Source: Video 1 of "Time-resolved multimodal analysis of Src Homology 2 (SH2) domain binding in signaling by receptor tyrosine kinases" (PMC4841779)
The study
The authors stimulate human A431 cells, a squamous carcinoma line that overexpresses the EGF receptor, with EGF. They follow tyrosine phosphorylation and SH2 domain binding over time by mass spectrometry, far-Western blotting and live-cell imaging.

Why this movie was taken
It is an example of the live-cell imaging. The cells express the isolated SH2 domain of the adaptor GRB2, which binds phosphotyrosine sites, fused to the fluorescent protein tdEOS. It is seen in its green form with 488 nm excitation and shown in grey. TIRF illumination mainly excites fluorescence close to the glass, at the basal membrane. Left: the cells, with a clock in minutes (0 to 23 min). Right: a plot of fluorescence intensity against frame number, built up as the movie runs. One frame is about 10 s. EGF was 25 ng/ml in the study's standard protocol; the exact moment of addition is not marked in the frames supplied. No scale bar is visible in those frames.

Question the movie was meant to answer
Does the GRB2 SH2 signal at the basal membrane change after EGF, and if so, with what time course and spatial distribution?

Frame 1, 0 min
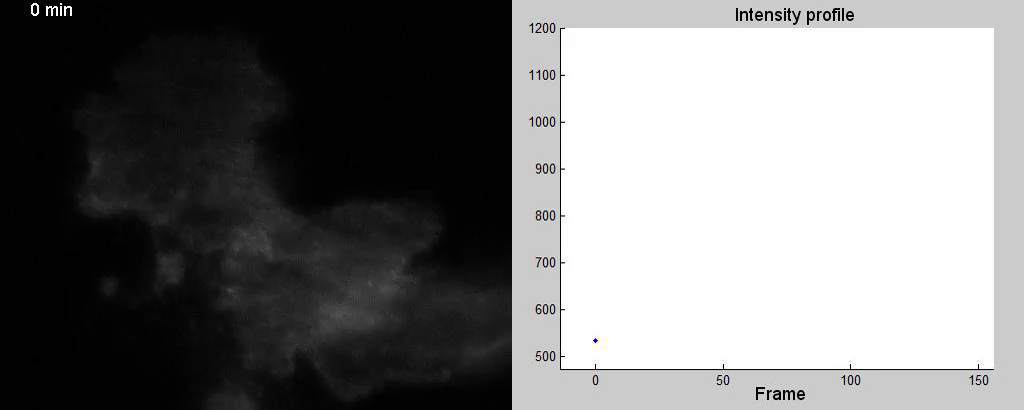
These are A431 carcinoma cells, which carry far more EGF receptor than most cells, so their plasma membrane can present a dense field of docking sites once EGF arrives. From other work, EGF drives the receptors to pair and phosphorylate tyrosines on each other's cytoplasmic tails. GRB2 then binds through its SH2 domain, mainly at pYXN motifs such as Y1068 and Y1086, and its SH3 domains bring SOS to activate Ras. The probe here keeps only the SH2 domain, so it should report available sites without delivering SOS, although it may compete with native GRB2. Its move from cytosol to basal membrane would raise the TIRF signal, and the time course would reflect phosphorylation, dephosphorylation and receptor trafficking.

At present the probe appears mostly unengaged: the adjoining cells show a dim, diffuse haze with few distinct spots, and the plot starts near 530. That fits an unstimulated state, with free probe in the thin cytosolic layer above the glass and perhaps a little bound to basal phosphotyrosine. The modestly brighter patches probably reflect closer adhesion, overlapping cells or higher expression; one frame cannot separate these from local binding. Nor does it show whether EGF has been added.

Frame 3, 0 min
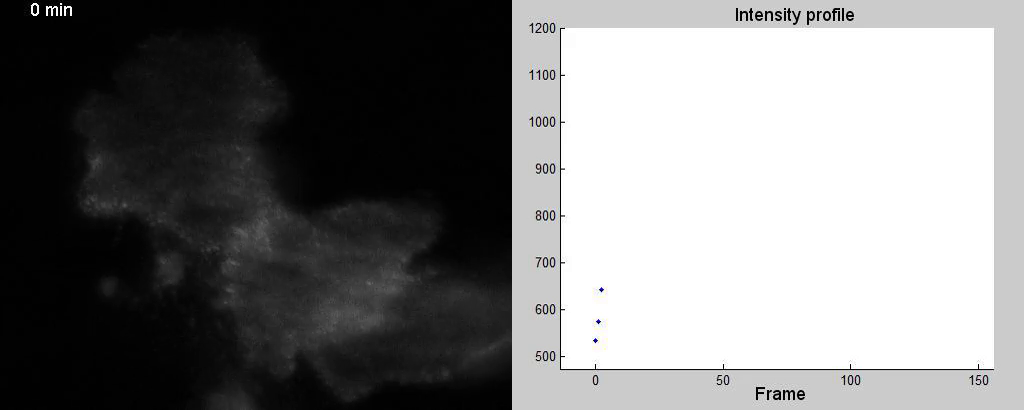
The SH2 probe is starting to collect at the basal membrane, probably because EGF has already reached these cells and their receptors are phosphorylating one another. Over about 20 s the plotted signal climbs from roughly 530 to 575 and then 640, the second step larger than the first. That is too fast for new probe synthesis but fits existing cytosolic probe diffusing to newly made phosphotyrosines within seconds.

The gain is uneven: small puncta sharpen along the lower free margin of the upper cell and where it meets its neighbour, while much of the cell interior stays dim and diffuse. This pattern favours local binding over a uniform illumination change, although a focus shift or tighter edge contact could contribute. EGF may reach the narrow gap beneath the cells from their margins first, or active receptors may be denser there. The puncta could be receptor clusters or early coated pits; without a second marker, their identity remains open.

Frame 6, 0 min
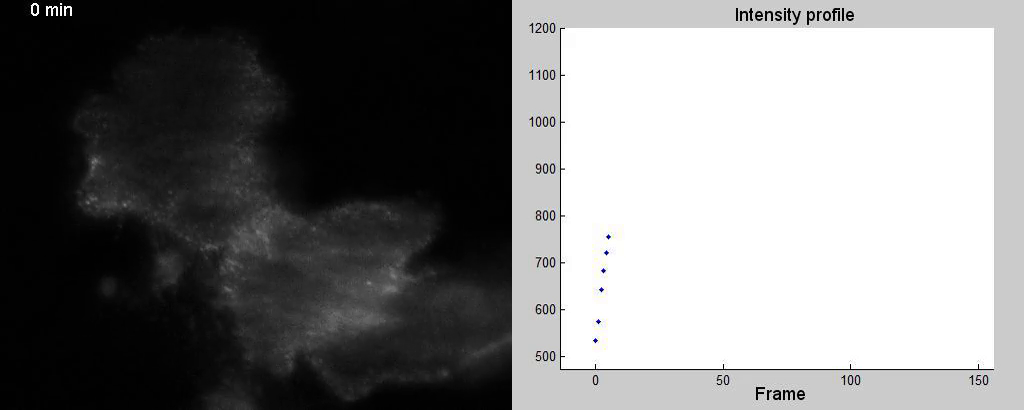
The SH2 probe keeps accumulating at the basal membrane, so newly phosphorylated sites probably still outpace those lost to phosphatases. The plotted signal rises from about 640 to 755 over roughly 30 s, but the steps shrink from near 40 to near 33 per frame after the earlier jump of about 67. This slight slowing could mean that phosphorylation is beginning to be balanced by dephosphorylation, or that free probe is running down; it is not yet a plateau.

Binding remains strongest at the cell edges. Puncta now dot both sides of the upper cell, and clusters brighten at the far tip of its neighbour, while the upper cell's centre stays dim. Sharpening at several separate margins strengthens the case for local recruitment, and still fits EGF entering the cleft from outside or active receptors being enriched there. Several bright sites persist in place, suggesting clustered or anchored receptors, although the SH2 domains may be exchanging rapidly within them. Nothing here shows internalization.

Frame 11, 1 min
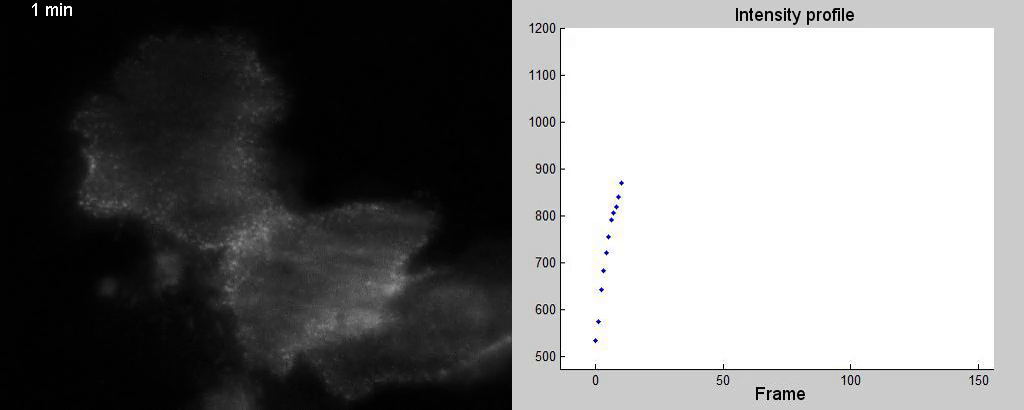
The basal membrane is still gaining docked SH2 probe, so available phosphotyrosine sites probably continue to increase a minute into the recording. The plotted signal rises from about 755 to 870 over some 50 s, but unevenly: steps fall to roughly 12-16 per frame, then recover to about 30. That recovery weakens my earlier suggestion that free probe was running down or dephosphorylation was catching up. The dip could reflect uneven EGF delivery beneath the cells, or just small focus changes.

Binding builds most clearly where the two cells meet, where puncta become denser and brighter, and at the far tip of the lower cell. Puncta also crowd the upper cell's margins, while its centre remains comparatively dim. In other work on SH2 probes, released domains often rebind nearby sites, so dense receptor clusters could hold probe longer and amplify these differences. The puncta could equally be coated pits collecting active receptors, but no inward movement is evident.

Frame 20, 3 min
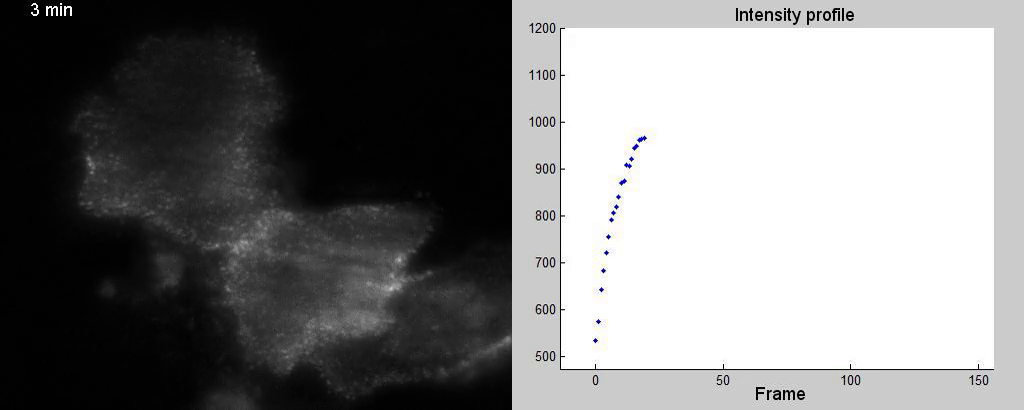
The basal membrane is approaching a balance between SH2 binding and loss. The plotted signal still rises, from about 870 to 965, but this takes some 90 s, averaging 10-11 per frame, and the last few points are almost level. Roughly half of the total gain had arrived within the first 50 s. The recovery to about 30 per frame in my last note was therefore brief and did not mark renewed acceleration.

Phosphatases may now be removing sites nearly as fast as EGF receptors make them, or free probe may be limiting; receptor uptake could also contribute, and bleaching could flatten the curve. The curve alone cannot separate these.

Probe gain is clearest at the lower cell's far edge, where several clusters intensify, while the punctate band at the cell junction largely persists. The upper cell keeps its studded margin and dim centre, so binding remains strongly peripheral. The persistent puncta fit local retention by rebinding, and no clear internalization is visible.

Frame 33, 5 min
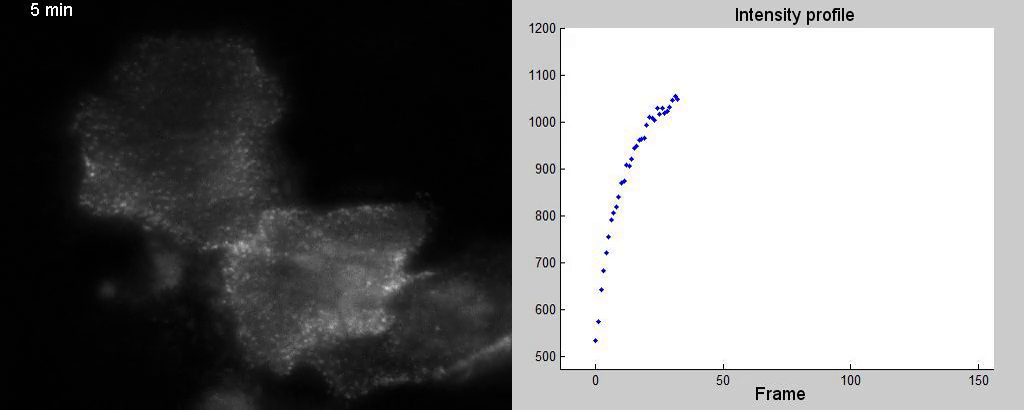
The basal membrane is still gaining docked SH2 probe, but slowly: the plotted signal climbs from about 965 to 1050 over roughly 130 s, averaging 6-7 per frame. After a quick step to about 1010, it wavers near 1020 and then edges up again, so the levelling in my last note was a pause, not yet a steady balance. Most of the rapid supply of new sites has probably been used. The slow gain could come from receptors activated later beneath the cells, or from active receptors clustering so that released SH2 domains rebind more readily.

The lower cell now carries more distinct puncta along its upper free margin and its lower lobe. The junction stays densely studded, while clusters at the far edge brighten and dim without a steady gain. This modestly favours clustering, but coated pits would look similar. Large-scale receptor loss from the basal membrane is not evident, though uptake could be offset by new binding.

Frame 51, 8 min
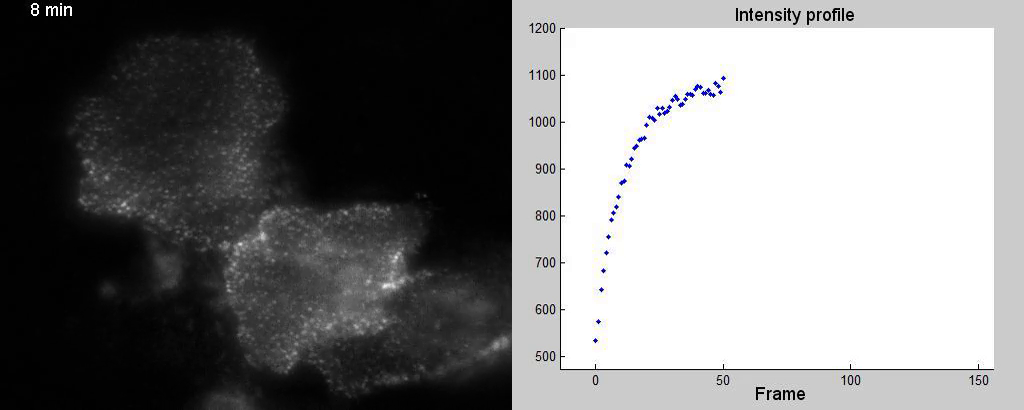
The basal membrane is now close to balance between SH2 binding and loss, while the bound probe becomes more concentrated in discrete puncta. The plotted signal creeps from about 1050 to 1090 over some 180 s, only 2-3 per frame, with point-to-point wobble of 10-30, so the last upward step need not mean renewed recruitment.

Puncta stand out more separately around the upper cell's rim and are now scattered through its interior, so binding is less strictly peripheral than before. In the lower cell, the dense band along its lower lobe breaks into distinct spots, and the contact with the neighbour beyond its far edge ends brighter, though it fluctuates on the way. Active receptors are probably gathering into clusters or clathrin-coated structures, where released SH2 domains rebind. Any uptake is not yet outpacing new binding, since the total does not fall.

The two cells are also starting to disengage. The broad studded band where they met narrows to a sharp, rounded margin on the lower cell, with a slightly dimmer strip beside it, and that cell's upper free corner has been drawing inward. EGF-driven contractility or weakening adhesion could do this; the movie reports neither.

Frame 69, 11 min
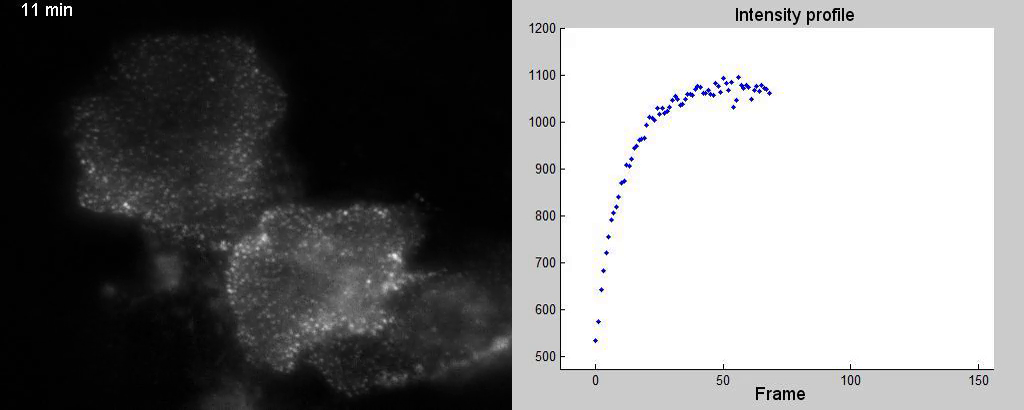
The basal membrane has reached a plateau in SH2 binding: new phosphotyrosine sites and newly arriving receptors now roughly replace those lost to phosphatases, uptake or bleaching. Over about 3 min the plotted signal stays mostly between 1050 and 1095 and ends near 1060. A dip to about 1030 recovers within some 20 s; both main cells dim together by 3-4% while their puncta stay equally sharp, which fits a brief change in illumination better than a pulse of dephosphorylation. The slight downward drift since then is within the scatter, so it does not show signal shutdown.

The plateau is probably dynamic, because the bound probe continues to redistribute. Puncta in both main cells stand out more strongly from the diffuse signal around them, and the clusters at the lower cell's far contact fluctuate and end as fewer compact spots. With the total flat, this supports concentration of existing sites into receptor clusters or coated structures more than fresh phosphorylation.

The two cells keep parting: the strip along the lower cell's margin darkens into a shallow gap, bridged mainly by puncta at the upper cell's tip. This is probably retraction of the basal footprint, though thin edges lifting from the glass would look the same. No internalization can be followed directly.

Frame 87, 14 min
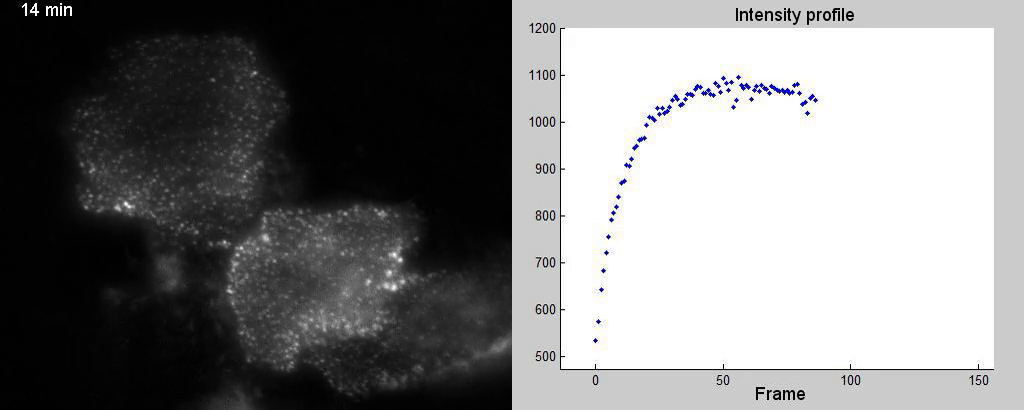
The basal membrane still holds SH2 binding at its plateau, so phosphotyrosine sites are being maintained roughly ten minutes after the rapid rise ended. The plotted signal stays near 1065-1080 for about 2 min, dips to about 1020, then recovers within some 30 s to 1045-1055. The curve follows the brightness of the upper cell, which dims by about 4% at the dip; the lower cell dims by no more than about 1.5% and ends level. The small shortfall is therefore not a shared loss of phosphorylation. Uneven illumination, membrane height or local turnover in the upper cell could each cause it.

Bound probe keeps concentrating locally. At the lower cell's far contact, clusters intensify into several bright, compact spots, while the diffuse signal across its nearby interior softens slightly. Active receptors are probably gathering there in clusters or endocytic structures, with SH2 domains rebinding among them; membrane moving closer to the glass could also brighten them.

The main event between the two cells is their separation: a distinct dark gap now runs along most of their former contact, leaving a row of bright puncta at the upper cell's tip as the last bridge. Puncta along the lower cell's exposed margin persist, so active receptors remain there after the neighbour pulls away.

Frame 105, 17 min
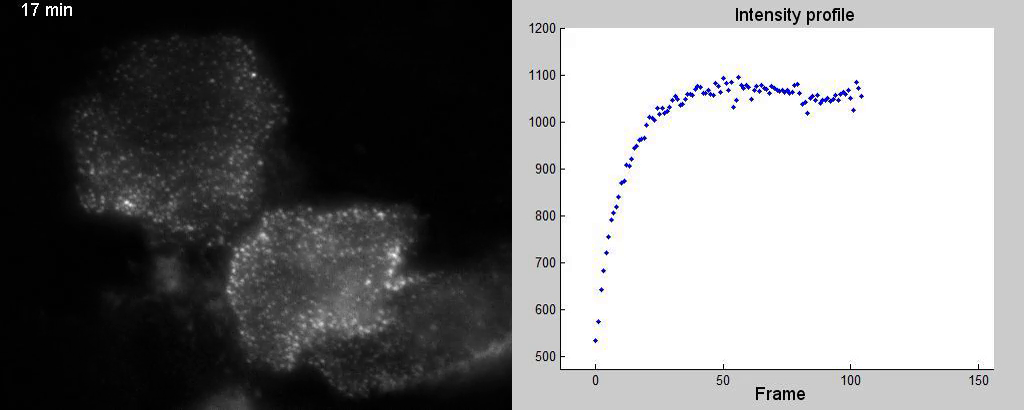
The basal membrane keeps SH2 binding at its plateau, so EGF receptor phosphorylation is still being renewed about as fast as sites are lost. The plotted signal holds near 1040-1055, edges up to about 1065, then swings from about 1030 to 1085 within a few frames and ends near 1055. The swing is mainly in the upper cell and its puncta do not blur, so a brief change in illumination or membrane height fits better than a coordinated change in phosphorylation.

A steady total still hides local change. The row of puncta bridging the upper cell's tip and its neighbour fades and breaks up over about 3 min, just as the gap between the cells darkens along its whole length. Retraction or lifting of that thin edge is the simplest reading, although dephosphorylation or uptake there cannot be excluded. Puncta along the lower cell's facing margin persist and end somewhat brighter.

At the lower cell's far contact, compact spots fill in to a more continuous bright chain while puncta stay sharp, so clusters there are probably rearranging or gaining neighbours. Most puncta elsewhere remain, so there is no general clearance of active receptors.

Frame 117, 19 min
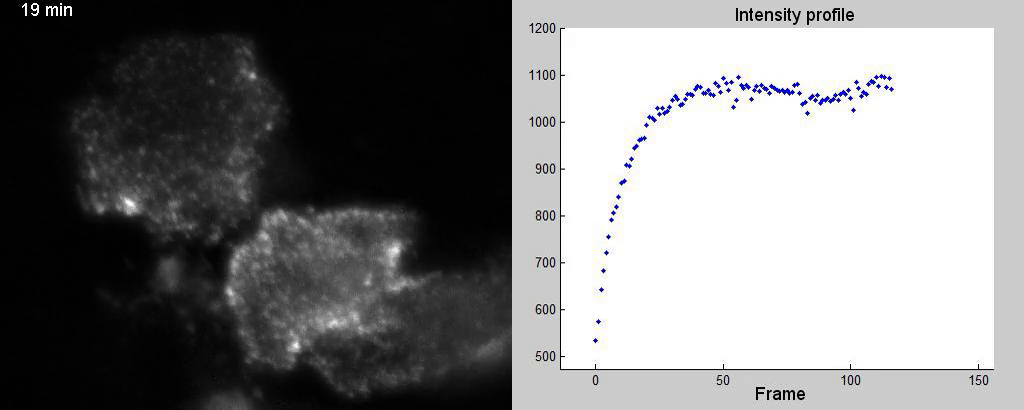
The basal membrane keeps its SH2 binding at the plateau, so receptor phosphorylation probably still balances loss about 19 min into the recording. The plotted signal climbs from about 1055 to 1095 over roughly a minute, then slips to about 1070. This only returns it to its earlier ceiling, so it argues against strong net bleaching but does not establish a new wave of phosphorylation.

Puncta soften gradually and then blur together in all the cells at once over the last minute, which indicates focus drift rather than receptor clusters dispersing or being internalized. The plot follows the upper cell and hardly changes, but the lower cell brightens by about 7% and the cell beyond it by a similar amount as focus drifts. That gain should not be read as recruitment, and fine turnover can no longer be followed.

Before the blur, the cluster on the upper cell's lower margin brightens and then persists, and the lower cell's far contact stays strong. Local clustering probably continues there, though tighter membrane contact could look the same. The dark gap between the two cells remains open.

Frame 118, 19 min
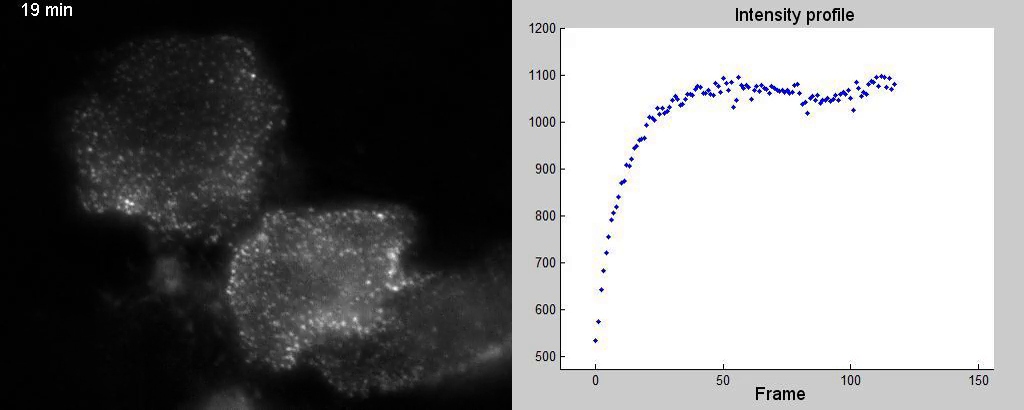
The receptor clusters were still in place behind the blur, so the basal membrane is keeping its SH2 binding in discrete sites about 19 min into the recording. Within one frame, about 10 s, puncta return sharply in all the cells while the plotted signal moves only from about 1070 to 1080. The lower cell drops by about 7% in the same step, back to its level before the blur. Both changes are too fast and too synchronous for receptors to recluster or unbind, and confirm that focus had drifted.

The sharper view shows bound probe in many small puncta across the lower cell's base as well as its rim, with a diffuse signal between them that probably mixes free probe and dispersed receptors. Bright patches at its lower lobe and on the upper cell's lower margin resolve into groups of compact spots. The bright chain at its far contact is still there in focus, made of closely packed spots, so it reflects a real local gathering of binding sites. The spots' size would suit either receptor clusters or coated structures; uptake is still not resolved.

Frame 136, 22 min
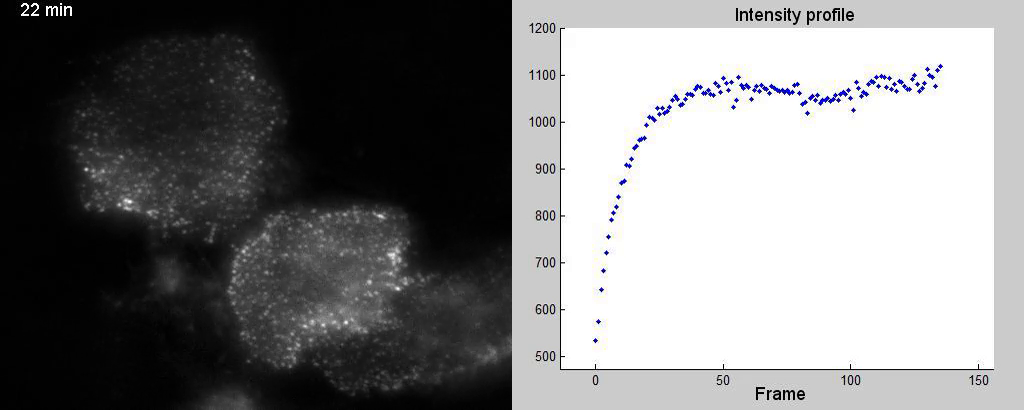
The basal membrane holds its SH2 binding at the plateau, so receptor phosphorylation shows no sign of shutting down at 22 min. The plotted signal hovers near 1065-1100 for about 2 min, then swings between roughly 1075 and 1115. The small excess over the earlier ceiling comes mainly from the upper cell, where the diffuse signal rises by about 6% across its interior; the lower cell gains only about half as much. This could be more dispersed binding, or simply membrane, cytosol or the illumination shifting after the return to focus.

Puncta along the lower cell's facing margin stay in place for minutes. In other cells coated pits last about a minute, whereas flat clathrin plaques last about 4-5 min (PMC2731173), and in another squamous carcinoma line EGF enlarges such plaques, which hold EGF receptor and GRB2 (PMC8850434). The persistent puncta are therefore probably stable receptor clusters, plaques or sites of repeated pit formation.

At the upper cell's tip, a few puncta become aligned in a short row reaching out into the cell-free space beside its neighbour. With the gap between the cells open, this is probably a retraction fibre or thin protrusion that still carries active receptors.

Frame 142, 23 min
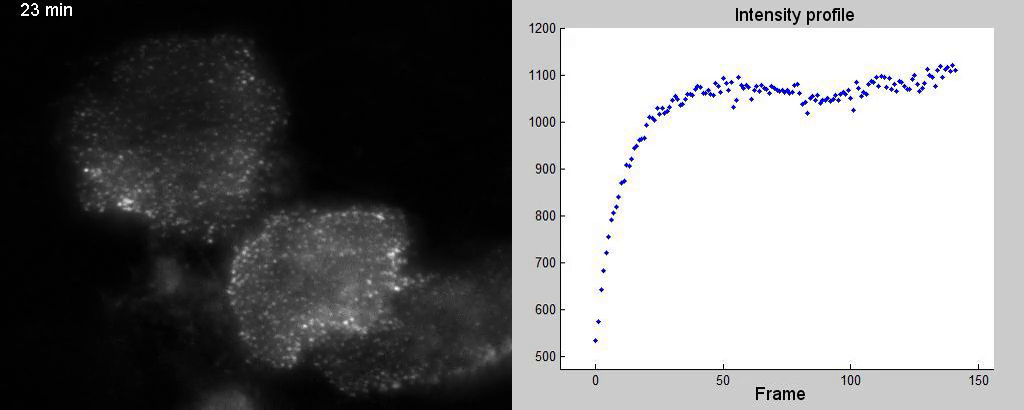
The basal membrane is holding SH2 binding slightly above its earlier ceiling, so EGF receptor phosphorylation is probably still being renewed at 23 min. The plotted signal stays near 1100-1120 for about a minute, so the excess now looks sustained, though small. Its cause is open: it is mostly a raised diffuse signal across the upper cell's interior, with a smaller change in the lower cell, and puncta stay in place but stand out slightly less from their surroundings. That could be dispersed bound probe, or cytosol, membrane and illumination settling. The short row at the upper cell's tip remains, now as separate spots.

Across the recording, the signal roughly doubles, reaching half its gain within about 80 s and then staying high. Recruitment starts at cell margins, which reach half their gain in about 1 min against 1.5-2 min for the interiors, and becomes punctate across the base, while the two main cells draw apart. Persistent sites probably reflect continuing phosphorylation and SH2 rebinding in receptor clusters, balanced against phosphatases and uptake, neither of which this probe resolves.

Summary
EGF receptors phosphorylate one another's tails after EGF binds, creating docking sites for the GRB2 SH2 domain. The tdEOS-tagged domain reports these sites as it moves from cytosol to basal membrane. At 0 min the A431 cells show mostly diffuse probe, with the plot near 530. Recruitment begins within one or two frames and reaches 870 by about 100 s, strongest at free margins and the cell-cell junction. Gain then slows: about 965 by 3 min, 1050 by 5 min and a plateau of 1050-1095 by 8-11 min. The curve follows the upper cell; the lower cell rises about as much, roughly twofold. While the mean is flat, puncta keep gaining contrast until about 18 min, so bound probe is probably concentrating. The late creep to 1100-1120 is mainly diffuse signal in the upper cell. Softened puncta at 19 min were focus drift, since they returned within one frame. The persistent signal probably reflects phosphorylation and SH2 rebinding balanced against phosphatases and receptor uptake. Meanwhile the two main cells draw apart: their contact thins by 8 min and is mostly a dark gap by 14 min.

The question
Yes, the SH2 signal at the basal membrane changes: it roughly doubles, reaches half its gain in about 80 s, nears a plateau by 8 min and stays high to 23 min. The 0 and 1 min frames show edge-biased recruitment; 11 and 23 min show puncta across the base, still densest at many margins. The movie answers clearly for time course and distribution in these cells, but only partly for cause. EGF addition is unmarked, there is no unstimulated or binding-dead SH2 control, and the plot appears to report one cell, so its small dips and late rise are not shared equally by the others. Focus, illumination, adhesion and bleaching also affect the signal.

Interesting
1. The two main cells separate: their broad contact at 1 min is a dark gap by 14 min, its last bridge of puncta breaks up by about 17 min, and the lower cell's upper free corner pulls in throughout. EGF may trigger contractility or junction loss; in other epithelial cells EGFR and FAK together promote actomyosin contractility (PMC8354753). Loss of the basal footprint is fairly certain; its cause is not. Test with a membrane marker, with and without EGF, and with ROCK or EGFR kinase inhibitors.

2. Binding spreads from the margins inward: rims reach half their gain in about 1 min, interiors in about 1.5-2 min, and the upper cell's centre gains least. Slow EGF entry beneath the cell, or more receptor or closer membrane at the edge, could explain this. The pattern is clear; the mechanism is a guess. Test with fluorescent EGF, tagged receptor and a membrane reference.

3. Many puncta persist for minutes and total binding does not fall by 23 min. Stable receptor clusters, repeated pit formation, SH2 shielding of sites from phosphatases, or flat clathrin plaques are possible; EGF enlarges such plaques, with EGFR and GRB2, in another squamous carcinoma line (PMC8850434). The paper's second movie, taken 40 min after EGF, still shows probe at the membrane, moving less freely than in pervanadate-treated cells. Persistence is fairly certain; identity is open. Test with clathrin co-imaging, single-molecule tracking, varied probe expression and late EGFR inhibition.

